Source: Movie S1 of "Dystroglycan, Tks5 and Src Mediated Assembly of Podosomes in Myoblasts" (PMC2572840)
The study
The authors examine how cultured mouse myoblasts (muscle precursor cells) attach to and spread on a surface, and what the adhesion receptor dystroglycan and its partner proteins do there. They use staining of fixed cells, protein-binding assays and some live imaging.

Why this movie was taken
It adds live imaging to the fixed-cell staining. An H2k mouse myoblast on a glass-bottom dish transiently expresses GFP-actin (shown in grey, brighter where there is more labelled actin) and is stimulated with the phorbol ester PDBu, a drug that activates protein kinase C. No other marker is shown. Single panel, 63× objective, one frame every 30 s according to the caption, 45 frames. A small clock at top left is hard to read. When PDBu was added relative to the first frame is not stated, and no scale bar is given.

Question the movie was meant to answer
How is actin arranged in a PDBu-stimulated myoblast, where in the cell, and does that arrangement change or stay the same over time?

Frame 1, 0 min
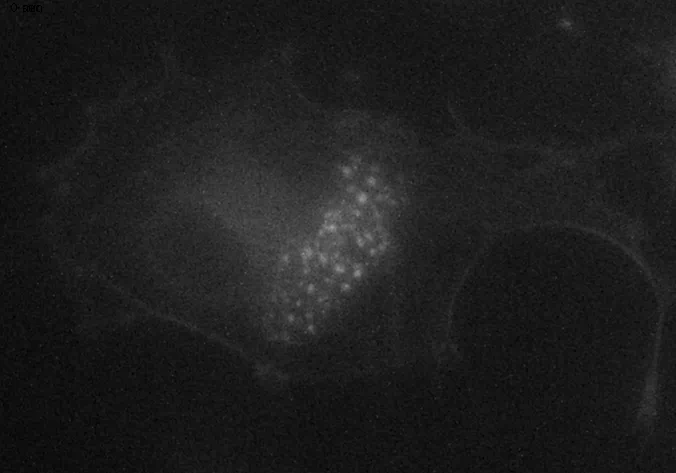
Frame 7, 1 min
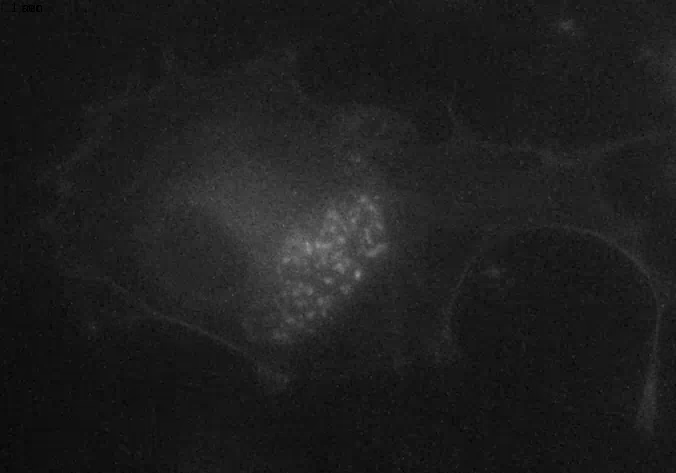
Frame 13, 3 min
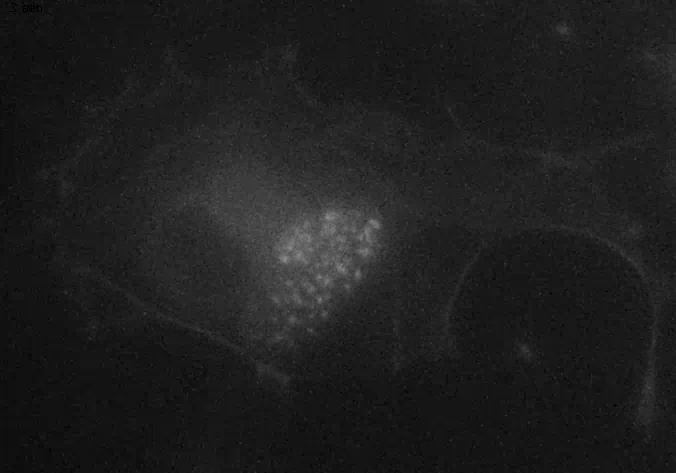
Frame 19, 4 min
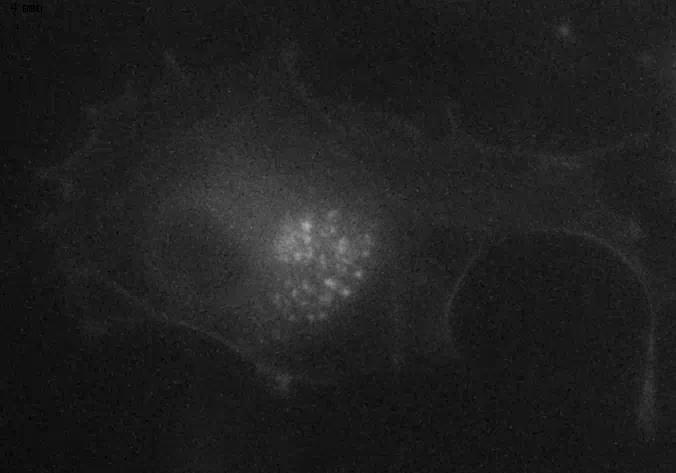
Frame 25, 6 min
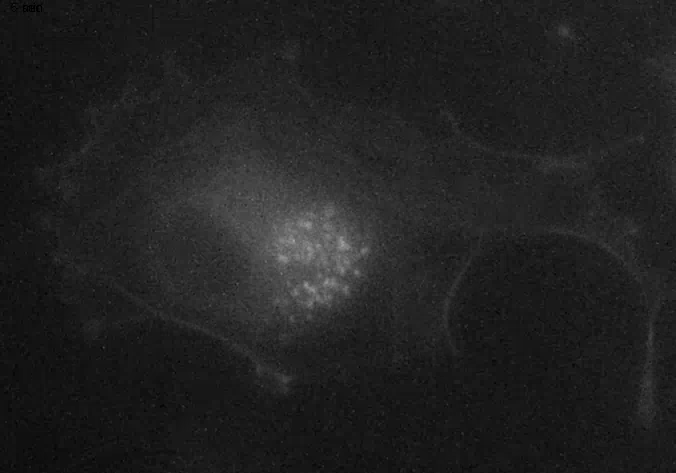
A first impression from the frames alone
Core loss works through one border after another, always sparing the nuclear side. Seen: the end farthest from the lower margin dissolves first (frames 1-6), tip before inner cores, and loss pauses at a core that stays bright. The end near the lower margin then thins (about frames 11-24), and the outer and lower flank goes last (about frames 31-41). The flank facing the nucleus keeps or gains actin until late. Inference: random death of independent cores would thin the array evenly, so loss more likely spreads between linked neighbours, or follows a gradient of membrane-glass gap, tension or PKC signalling set by the nucleus and cell body. The alternating borders suggest a disassembly front that can start, stall and restart elsewhere.

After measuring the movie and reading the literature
One cell's adhesion spots vanish lopsidedly
In one drug-treated muscle precursor cell (0 of 2 other cells agree), a patch of actin spots shrinks toward its nuclear side because spots on the far side vanish more often, not because spots slide; whether the nucleus causes this is untested.

The pattern rests on one array in one cell; neither of the two other movies repeats it (0 of 2). In both, long-lasting central actin lies farther from the nuclear centre, not nearer, although those arrays sit partly under the nucleus.

A phorbol-ester-treated myoblast carries about 60 actin cores, podosome-like, beside its nucleus. Over 45 frames the patch shrinks to a few cores on the nuclear side. The first reader saw loss border by border, nuclear side spared, and suspected a front passing between neighbours or a gradient set by the nucleus.

The order of loss is largely real. The far tip goes by about frame 5, the zone below it by 15, the lower end by 27, the outer-low flank and centre by 37-38, while the nuclear flank brightens and keeps core contrast to the end. The side of greatest loss turns from up to down-right, more than a fixed direction would give (p 0.01). But in the middle phase two borders are lost together, and 96 new cores appear during 136 losses.

Cores far from the nucleus die more often: 53 of 440 core-frames in the farthest quartile against 20 of 439 in the nearest, in each epoch and under seven detection settings. Depth from the patch border does not predict loss. Distance from the nucleus fits modestly better than a fixed axis, but the best-fitting origin is the patch's nuclear-facing rim, with wide limits. So a one-sided gradient is shown; a role for the nucleus is not.

Cores do not slide. The patch centre approaches the nucleus at 0.86 px per frame while tracked cores average zero, so selective loss, plus some gain on the nuclear side, moves the patch.

The neighbour-to-neighbour reading is not supported. An excess of recently lost neighbours survives control for nuclear distance but disappears within local patches and time windows. A companion test has low power in simulations, so weak coupling remains possible.

Core width is steady until late, margins do not fade and intensity does not fall; rising haze makes the last ten frames less secure. The nearby margin retreats about 10 px toward the patch. Cell reshaping is my inference; tension, membrane height and PKC activity are unmeasured.

The source paper says only that dynamics resemble smooth muscle cells; figures 1, 2, 4, 5 and 6 show no order of loss. Cluster movement by formation on one side and dissolution on the other, without moving podosomes, is published for dendritic cells. This is one myoblast example of a known kind.

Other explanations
1. Loss spreading between neighbours (a disassembly front): about 12%. For: dying cores have more recently lost neighbours (z 2.9), surviving control for nuclear distance (logit 0.17±0.08; stratified z 2.3, p 0.013); the significant turning of the weak side (p 0.01) is compatible with it. Against: no excess within small patches and 5-frame windows (z -0.95 to -1.56), although such strata may absorb a real front; residual death-time correlation among frame-1 neighbours z -1.23. Simulated contagion gives +0.92±1.1, random or gradient death about -0.6, so power is low: not supported, not excluded.
2. Independent loss at a uniform rate: about 2%. Against: 20/439 to 53/440 across distance quartiles; null AIC 948.3 against 925.0.
3. Distance from the array's own centre, i.e. plain shrinkage: about 10% alone. For: AIC 938.8 beats the null and it adds slightly to nuclear distance (923.2). Against: worse than nuclear distance alone (925.0).
4. Focus change or a tilting ventral membrane: about 10% as main cause, likelier as contributor after about frame 35. For: haze and the nuclear outline grow. Against: constant core width until late, unfading margins.
5. Cores sliding inward: below 3% (zero mean speed).
6. Bleaching: below 2% (mean field intensity rises from 29.7 to about 33).

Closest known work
PMC5062568 (opened), dendritic cells: nearest. Same: a podosome cluster translates while individual podosomes do not, by formation at the front and dissolution at the rear; neighbouring podosomes show correlated fluctuations and actomyosin links. It also cites macrophages where old podosomes dissolve at the cell interior and new ones form at the leading edge, the opposite polarity to S1. What is left as new: the same kind of one-sided turnover in one PDBu-treated myoblast, ending in loss of the array, with the weak side turning. PMC5802837 (opened), macrophages: podosomes dissolve at the trailing and form at the leading edge; supervillin-driven myosin hyperactivation dissolves rear podosomes. PMC10202956 (opened): wave-like coordination of podosome oscillations, not array loss. PMC5765046 (abstract only): fission of podosome rosettes. PMC6436839 and PMC4364673 (abstracts only): PDBu podosomes in smooth muscle; the abstracts give no order of loss.

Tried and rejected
Generalisation to S2 and S3: failed, opposite sign. Nuclear centre as the origin of the gradient: not the best fit, wide limits. Hull-edge depth as predictor: no effect. Neighbour-triggered loss: weak signal, gone in local strata, low power. Inward sliding of cores: none. Registration of the right-hand field as stage drift: rejected, because the concave margin itself moves. Arc-apex tracking failed, pinned at the window edge. Nuclear-edge sharpness: no consistent trend. Single-threshold connected area: unstable.

